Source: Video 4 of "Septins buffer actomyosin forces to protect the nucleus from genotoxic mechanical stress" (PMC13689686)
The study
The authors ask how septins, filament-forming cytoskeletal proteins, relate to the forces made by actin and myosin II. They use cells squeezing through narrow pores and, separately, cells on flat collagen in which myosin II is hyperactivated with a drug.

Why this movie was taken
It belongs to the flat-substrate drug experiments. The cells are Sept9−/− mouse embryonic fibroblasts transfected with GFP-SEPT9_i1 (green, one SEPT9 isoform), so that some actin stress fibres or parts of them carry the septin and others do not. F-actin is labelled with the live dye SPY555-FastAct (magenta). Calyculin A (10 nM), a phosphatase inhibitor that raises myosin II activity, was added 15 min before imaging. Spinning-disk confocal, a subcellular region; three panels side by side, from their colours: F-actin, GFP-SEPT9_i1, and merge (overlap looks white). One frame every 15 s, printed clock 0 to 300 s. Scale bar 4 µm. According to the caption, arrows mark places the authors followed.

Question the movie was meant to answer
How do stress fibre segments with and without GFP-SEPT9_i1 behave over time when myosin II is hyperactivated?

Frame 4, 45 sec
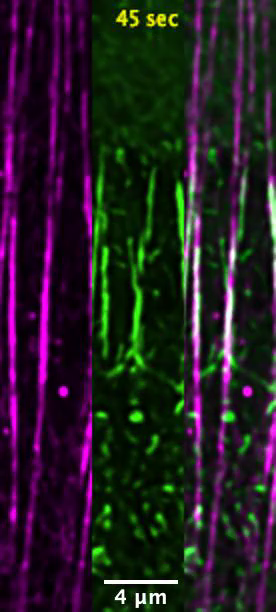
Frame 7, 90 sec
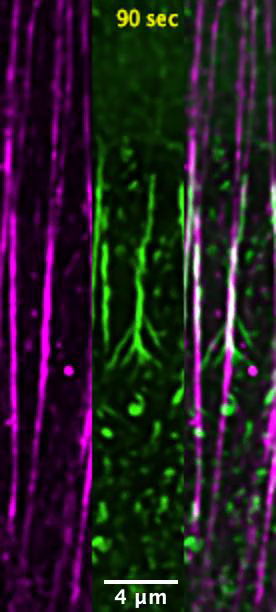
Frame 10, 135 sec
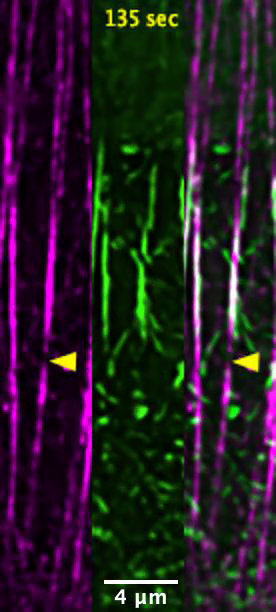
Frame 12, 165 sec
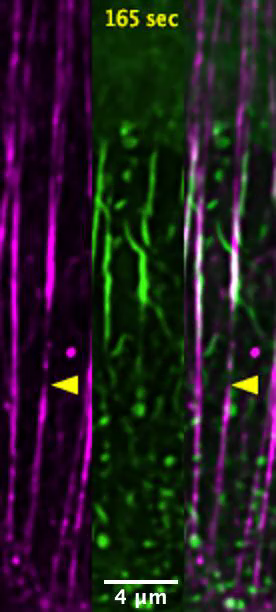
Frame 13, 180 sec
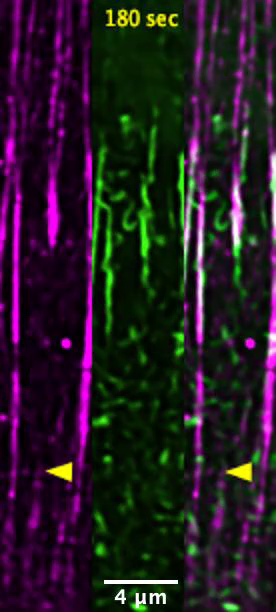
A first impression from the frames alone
A septin loop and cross-bridge precedes convergence of two coated bundles and a dense actin focus at the same place. Seen: a septin loop lies between the two strands at 45 to 105 s. From about 150 s a short oblique septin bridge joins them, persists to about 255 s, and resolves into a clean V by 270 s. F-actin builds strongly at this junction from about 240 s. The bridge is visible well before the actin focus. Inference: septin may crosslink two stress fibres and let myosin zip them together, making a contractile node that strengthens the surviving cable. The halo around the focus leaves open that an actin body is moving through focal planes.

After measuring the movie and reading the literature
Septin link stretches between fibres; zippering not shown
In one place in one movie a thin septin strand joins two neighbouring actin cables, but the cables already met at the start and spread apart while the strand became visible, and the actin clump that appears later gains no septin, so the movie does not show septin zipping cables together.

The needed tests of cause cannot be run: there is no z-stack, myosin label or septin-free control fork, and the focus sits at the cropped edge. This is one junction in one movie.

In this mouse fibroblast myosin II is overdriven and some stress fibres carry GFP-SEPT9_i1. The first reader proposed that a septin bridge came first, then convergence of two bundles, then a contractile actin node.

The septin link is real as continuity: 20 of 21 frames at threshold 90, against 0.6-3.6% in placebo windows. It weakens at stricter thresholds (5 of 21 at 150), and a crossbar distinct from the fork's apex is resolved in only 4 of 21 frames. It is poor in F-actin at 165-195 s.

The order differs from the proposal. The strands already meet in a fork at 15 s. Actin separation is 0.42-0.47 µm up to 105 s, 0.77 µm near 180-195 s and 0.58 µm at 300 s; septin follows. The fork therefore opens as the crossbar appears and then partly closes. The late closing, with an upward shift of the apex, is the best evidence left for zippering. Opening starts by 120 s, around the tearing of the neighbouring fibre; recoil as its cause is inference. The other candidate bridge in the movie spans fully in only one or two frames, and those fibres then move apart and one breaks. So a bridge is followed by even partial convergence in 1 of 2 cases.

The actin focus is real. From 225 to 300 s its actin doubles while septin stays at 82-87, and adjoining strands lose no actin. By contrast, septin on the one contracting coated fibre rises, 105 to 130 before breakage and 133 to 169 in its clump. The focus starts on the left strand near the crop edge, below the septin apex. Haze beside it suggests an out-of-focus body, but haze by the other clump overlaps it, so this stays open, as does local contraction.

The source text reports severing and retraction, and discusses septin crosslinking, with nothing found on this junction. Its figure images were unavailable; the supplements are blots. The nearest paper opened shows arcs fusing at connection points (PMC4714978); cortical actin build-up with myosin pulses is also known (PMC7877910).

What is left is one septin span that persists while a fork opens and partly recloses. The sequence bridge, convergence, node is not supported.

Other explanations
1. Septin crosslink plus myosin zippering makes a contractile node. For: SEPT9_i1 crosslinks actin (source); link precedes focus; partial closing 0.77 to 0.58 µm and apex shift after 195 s. Against: no net convergence from 0 s in actin, septin not concentrated in the focus, adjoining strands lose no actin. Needs myosin label and septin-free forks: not runnable. About 15%.
2. Local septin-independent myosin-driven contraction or actin assembly. For: transient F-actin build-up with myosin pulses is known (PMC7877910). Against: starts at the crop edge, haze. About 15%.
3. Chance septin rod across the gap. For: free rods are common; strict crossbar in only 4/21 frames; continuity only 5/21 at threshold 150. Against: placebo 1-4% at thresholds 90-150. About 8%.
4. Whole-field focus drift. Against: strands stay sharp, lower-strand actin flat at 110-116, global actin about 48. Unlikely; a local out-of-focus body stays open.

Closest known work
Nearest: PMC4714978 (Tojkander 2015, opened in passages): arcs fuse laterally, often starting at connections to dorsal fibres. Same: merger at connection points. Differs: fusion completes; the word septin was searched and gave no passage.
PMC13689686 (source, opened): same movie, cites septin crosslinking and flexible links; event not described.
PMC7877910 (Lehtimäki 2021, opened): myosin pulses with transient F-actin in the cortex, including MEFs; no calyculin or septin bridge.
PMC9982393 (review, opened): septins regulate actin bundling; lists Dolat 2014 and Mavrakis 2014, which I did not open.
PMC11077590 (abstract only): SEPT9 level affects stress fibres.
Left as new: only one actin-poor septin span that stays while a fork opens and partly recloses.

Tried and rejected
Whole-field drift by phase correlation: septin panel at most 0.5 px per step; the actin panel's axial values follow fibre retraction and were not used. Argmax separation at y 200-210 failed where strands overlap or saturate; replaced by two-Gaussian fits, which themselves fail for septin at y 205 late (0.07 µm at 285 s). Second bridge as a repeat: septin reaches from the right strand to the middle fibre only at 60 s (threshold 90), 60 and 90 s (70), never at 110; spacing then goes 1.57-1.62 to 1.84-1.89 µm and the middle fibre breaks. It is a weak counter-case. Strand actin feeding the focus: not found. Halo as proof of an out-of-plane body: weakened by the clump's own halo.

